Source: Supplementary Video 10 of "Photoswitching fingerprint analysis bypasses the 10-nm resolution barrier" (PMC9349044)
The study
The authors build DNA origami carrying four fluorophores at set spacings (18, 9, 6 or 3 nm), or a single one as reference, and image them by single-molecule localization methods (dSTORM and DNA-PAINT) to test how spacing affects the fluorescence signal over time.

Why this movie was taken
It belongs to a dSTORM series (reference, 18, 9, 6 and 3 nm). Here each origami is designed to carry four Cy5 dyes 3 nm apart. There are no cells: origami are fixed to a coverslip through biotin and imaged in thiol photoswitching buffer by wide-field microscopy, with red (about 640 nm) excitation only, roughly 5 kW per square cm. White spots are Cy5 emission; dyes in one origami are too close to separate in a raw frame. Single grey-scale panel. Recordings are described as 10 min at 5 ms per frame, but the file has 6,000 frames, so the time per movie frame and the span covered are unsure. Video 11 has the same caption. Scale bar 2 µm.

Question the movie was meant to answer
How do the number, brightness and on/off behaviour of the Cy5 spots change over the recording at this dye spacing?

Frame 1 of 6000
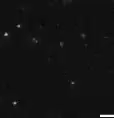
Each DNA origami here is a folded DNA scaffold, held to the glass by biotin and designed to carry four Cy5 dyes 3 nm apart. Under strong red light, a Cy5 cycles between ground and excited state and emits until it crosses into a long-lived dark state. In thiol buffer, that state generally forms through the triplet state, when a thiolate adds to the dye's polymethine chain. The dye can later recover, or bleach for good. Three nanometres is well inside the usual Cy5-to-Cy5 energy-transfer range, so neighbours can probably share excitation, and a dye that is off but still absorbs could drain an emitting one. The recording tests whether this coupling changes how often origami light up, how brightly and for how long.

At this moment only a sparse subset of origami is emitting: about five clear spots and several fainter ones on a dark field. The closest pair lies roughly half a micrometre apart, so it is most likely two origami, not dyes within one. Unequal brightness could reflect different numbers of active dyes, emission for only part of the exposure, incomplete labelling or uneven illumination. One frame cannot separate these, or reveal how many origami are dark, bleached or absent.

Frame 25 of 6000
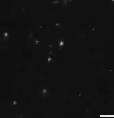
Individual origami are switching independently: some lose their emission while others gain it, so the number lit stays roughly steady although the set changes. Three origami lit at the start went dark early in the interval and stayed unseen in the frames sampled; their emitting Cy5 probably entered the thiol-induced dark state, though bleaching would look the same. One member of the close pair also vanished while its neighbour persisted, supporting two separate origami.

Meanwhile, an origami about 4 µm to the right of the lower-left emitter lit up where none was visible, one at the far-left edge flashed briefly around frame 11, and two others near the centre brightened after starting faint. Recovery of a dark dye, or a second dye joining an active one, could explain this. The far-left and lower-left origami kept emitting throughout, either in one long on-period or in repeated short ones. The video encoding may hold faint spots between frames, so these on-times cannot yet be read as evidence for or against 3 nm coupling.

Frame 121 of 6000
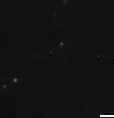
The origami keep blinking reversibly, and one now shows a full off-and-on cycle. The emitter below the brightest central origami was dark in every frame sampled from 31 to 81, shone strongly again at the same place by about frame 90, then faded and was gone by 121. The site was therefore not fully bleached. Either its Cy5 recovered from the dark state or another of its dyes took over, which raw frames cannot separate.

Other origami gave shorter bursts: one at upper right rose to a peak near frame 51 and faded by 91, one at upper left was lit near 51, and one about 1 µm above the cycling emitter flashed near 81. Emission is thus being passed around a larger set of sites than any one frame shows.

The central origami was lit throughout, then dimmed to about a third of its usual strength by frame 121. One of several active dyes may have switched off, a dark neighbour may be draining the emitter, or emission may have filled only part of that exposure. The far-left origami went dark after frame 81 and the two lower ones after about 41 to 51, while two lower-left sites lit up by the end, one of them at the edge site that flashed near frame 11. Fewer clear emitters remain, about three versus five or six, so the earlier steady number did not hold. Dark-state accumulation or bleaching could cause this, but with so few emitters chance could too.

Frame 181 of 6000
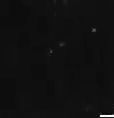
The central origami's dimming was partly reversible: by frame 131 it had regained over half of its earlier strength, so its brighter state had not been wholly lost. By 141 it had dropped to about a quarter of that strength, a level it kept in every later sample. One of several active Cy5s may have gone dark, a dark neighbour may be draining the emitter, or blinking may be too fast for one exposure. The weak signal could also be partly compression residue, so it is not evidence of steady emission.

Elsewhere, sites seen before are waking again. Both lower-left origami were dark by 131 and stayed unseen, by dark-state entry or bleaching. A faint site to the upper right, seen from 131 to 151, coincides with an origami lit at frame 1. A second, about 1.8 µm farther to the upper right, lit by 171 and is now the brightest; it had already emitted between about frames 41 and 81. The origami below-left of the centre, which flashed near frame 81, flickered weakly and then brightened. At each of these places at least one dye probably stayed unbleached while dark, because the same spot emits again. Clear emitters fell to about one before returning to two or three, so no continuous loss is evident.

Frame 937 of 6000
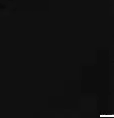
Most of the Cy5 is now dark, and origami emit only in isolated bursts: sampled every tenth frame, about three quarters of this interval shows no clear spot, against about four spots per frame before. First the origami below-left of the centre flared to one of the brightest signals so far at frames 191 to 201, then went dark by 211. The central origami and the upper-right one faded by about 240.

Later bursts mostly reused known sites. One near the lower right shone at 311. The central origami re-emitted around 371, 761 and 811, within 0.2 µm of its earlier position, with a weaker recurring site about 2.7 µm above it. A lower-left origami last lit at 121 re-emitted at 701, while a site below the centre that had not been clear before flared at 711 and more strongly at 851. Dyes at these returning sites had stayed unbleached in the dark state and recovered.

The decline probably combines dark-state accumulation with bleaching. Energy transfer at 3 nm could contribute in a second way besides draining an emitter: in a published Cy5 model, an emitting dye passes energy to a thiol-bound dark neighbour and occasionally switches it back on, which crowds emission, and hence bleaching, into the early part of a recording (PMC13197066). This movie does not report which process acts, and compression may erase weak emitters.

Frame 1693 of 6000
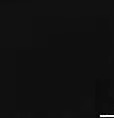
The Cy5 dyes have settled into a mostly dark population that still emits in rare bursts: about four fifths of the sampled frames hold no clear spot, but emission never stops for the whole interval. A site at the top edge was lit around frames 951 to 981 and again near 1391, and another near the top shone brightly at 1321 and 1481.

The most telling bursts come from known sites. The lower-right origami that was lit at frame 1 and then went dark shone strongly at 1121 and weakly at 1181, at the same place to within about 0.1 µm. An upper-left origami also lit at frame 1 re-emitted at about 1501 and 1651. Either its first dye recovered or another dye of the same origami took over, but in both origami at least one Cy5 had survived about a thousand frames or more. Their earlier darkness was therefore not complete bleaching.

Such sparse emission is what a low duty cycle produces. In thiol buffer a Cy5 spends far longer bound to thiolate than emitting, so even a few dozen dyes leave most frames empty. Bleaching probably removes some dyes as well, in an unknown proportion. By the end of the interval no origami is clearly lit.

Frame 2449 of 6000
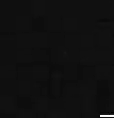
The surviving Cy5s keep resuming emission, and in this interval they do so slightly more often: about a third of the sampled frames hold a spot. Most bursts can be matched to known origami. The central origami emitted weakly around frame 1741 and clearly at 1821. The site below the centre that flared at 851 lit repeatedly between about 1851 and 1921, reaching its brightest at 1911. The upper-left origami lit near frame 51 shone again at 2001, as strongly as before.

An origami in the lower right, visible only faintly near the start, was lit in four successive samples from 2051 to 2081 and again at 2421. The origami below-left of the centre, unseen since 201 until a weaker burst at 1861, shone clearly at 2401. A separate site about 1.4 µm below the central one emitted at 2161 and at 2431 to 2441, and is fading at 2449.

Each burst probably comes from a Cy5 that sheds its thiol adduct, emits, and returns to the dark state or bleaches. Because the same sites return after gaps of hundreds to about two thousand frames, each still holds at least one unbleached dye. With samples ten frames apart, bursts cannot be timed precisely, and the cluster of activity here may be chance.

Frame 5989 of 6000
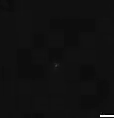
Cy5 is still switching at the end of the recording: the weak emitter at frame 5989 sits on the site below the centre that had already burst at 711, 851, 1851 to 1921, 3471 and 5721 to 5741. That makes a recovered dye far likelier than an impurity or residue. Its weakness could mean emission during only part of the exposure, loss to a dark neighbour, or dimming by compression.

Through this long interval emission continued as isolated bursts, seen in about a tenth of sampled frames. The origami below-left of the centre emitted at 2641, 3761 and 4361, and the central one at 3171, 4461 and 5831. The upper-left site lit near frame 51 emitted at 4371 and 5831, the lower-right origami from frame 1 at 4531, and the far-left origami, last clearly lit at 81, weakly at 5951. These origami thus kept at least one photoswitchable dye for most of the movie.

The strongest late bursts, near 4371, 4531 and 5831, are about as bright as the early spots, so what fell is mainly how often origami emit and how many are lit together. Most of that fall came within the first two hundred frames. It fits early dark-state filling plus bleaching of some dyes, in unknown proportions.

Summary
Each origami should hold four Cy5 dyes 3 nm apart, close enough to exchange excitation energy. Red light drives each dye between emission and, generally through thiol addition, a long-lived dark state, until it bleaches. At first several origami are lit in every frame, about four on average over the first 200 frames, and one completes an off-and-on cycle by frame 91. A last strong flare comes at 191 to 201. After that, emission falls to isolated bursts, seen in about a quarter of sampled frames up to 937, a fifth up to 1693, a third up to 2449 and a tenth from there to the end. There is no complete shutdown. Many bursts return to known sites within about 0.1 to 0.2 µm: the lower-right origami of frame 1 at 1121 and 4531, the central origami at 811, 1821 and 5831, and a site below the centre from 711 to 5989. Many origami therefore kept at least one live dye. Dark-state accumulation and bleaching probably both contributed to the decline. Frame 5989 falls near 30 s if frames last 5 ms, or 10 min if the file spans the whole recording.

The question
Largely answered for number and on/off behaviour. Sampled every tenth frame, clear spots fell from about four per frame (frames 1 to 191) to 0.1 to 0.4 afterwards, and roughly half of all clear detections fell in the first 200 of 6,000 frames. Switching changed from overlapping, frequent emission to rare isolated bursts that lasted to the end. Brightness varied between and within sites, but the strongest late bursts (4371, 5831) rivalled early ones, so no overall fall in burst brightness is shown.

The companion movies suggest that spacing matters. The first 200 frames held about half or more of the clear detections in both 3 nm movies, about 16% in the 6 nm movie, about 5% at 9 and 18 nm, and 2 to 3% for the single-dye reference, where even emission would give about 3%. This is one or two fields per design, with different contrast scaling and compression, and the delay between laser-on and the first frame is unknown. The trend supports a spacing effect but not its mechanism. Burst durations cannot be measured.

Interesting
First, the early crowding of emission at 3 nm fits a published Cy5 model in which an emitting dye passes energy to a thiol-bound dark neighbour and occasionally switches it back on, raising early emission and hastening bleaching (PMC13197066). Moderate confidence in the pattern, low in the cause, since nothing here reports energy transfer. Comparing many fields from laser-on, with fluorescence lifetime over time, would test it: a short early lifetime that lengthens as dyes bleach would support it.

Second, some origami emitted again after thousands of dark frames; the far-left one was last clearly lit at 81 and returned weakly at 5951. High confidence that sites recur, but whether the same dye recovered or another took over is open. Counting bleaching steps after switching the buffer to a non-blinking one would show how many dyes remain.

Third, the central origami's late bursts, and those of its neighbour below-left, were about half as strong as their early maxima, which could mean two dyes were on together early and one later. Low confidence, since partial exposure or compression could mimic it. Uncompressed intensity traces and photon-coincidence measurements would test this.

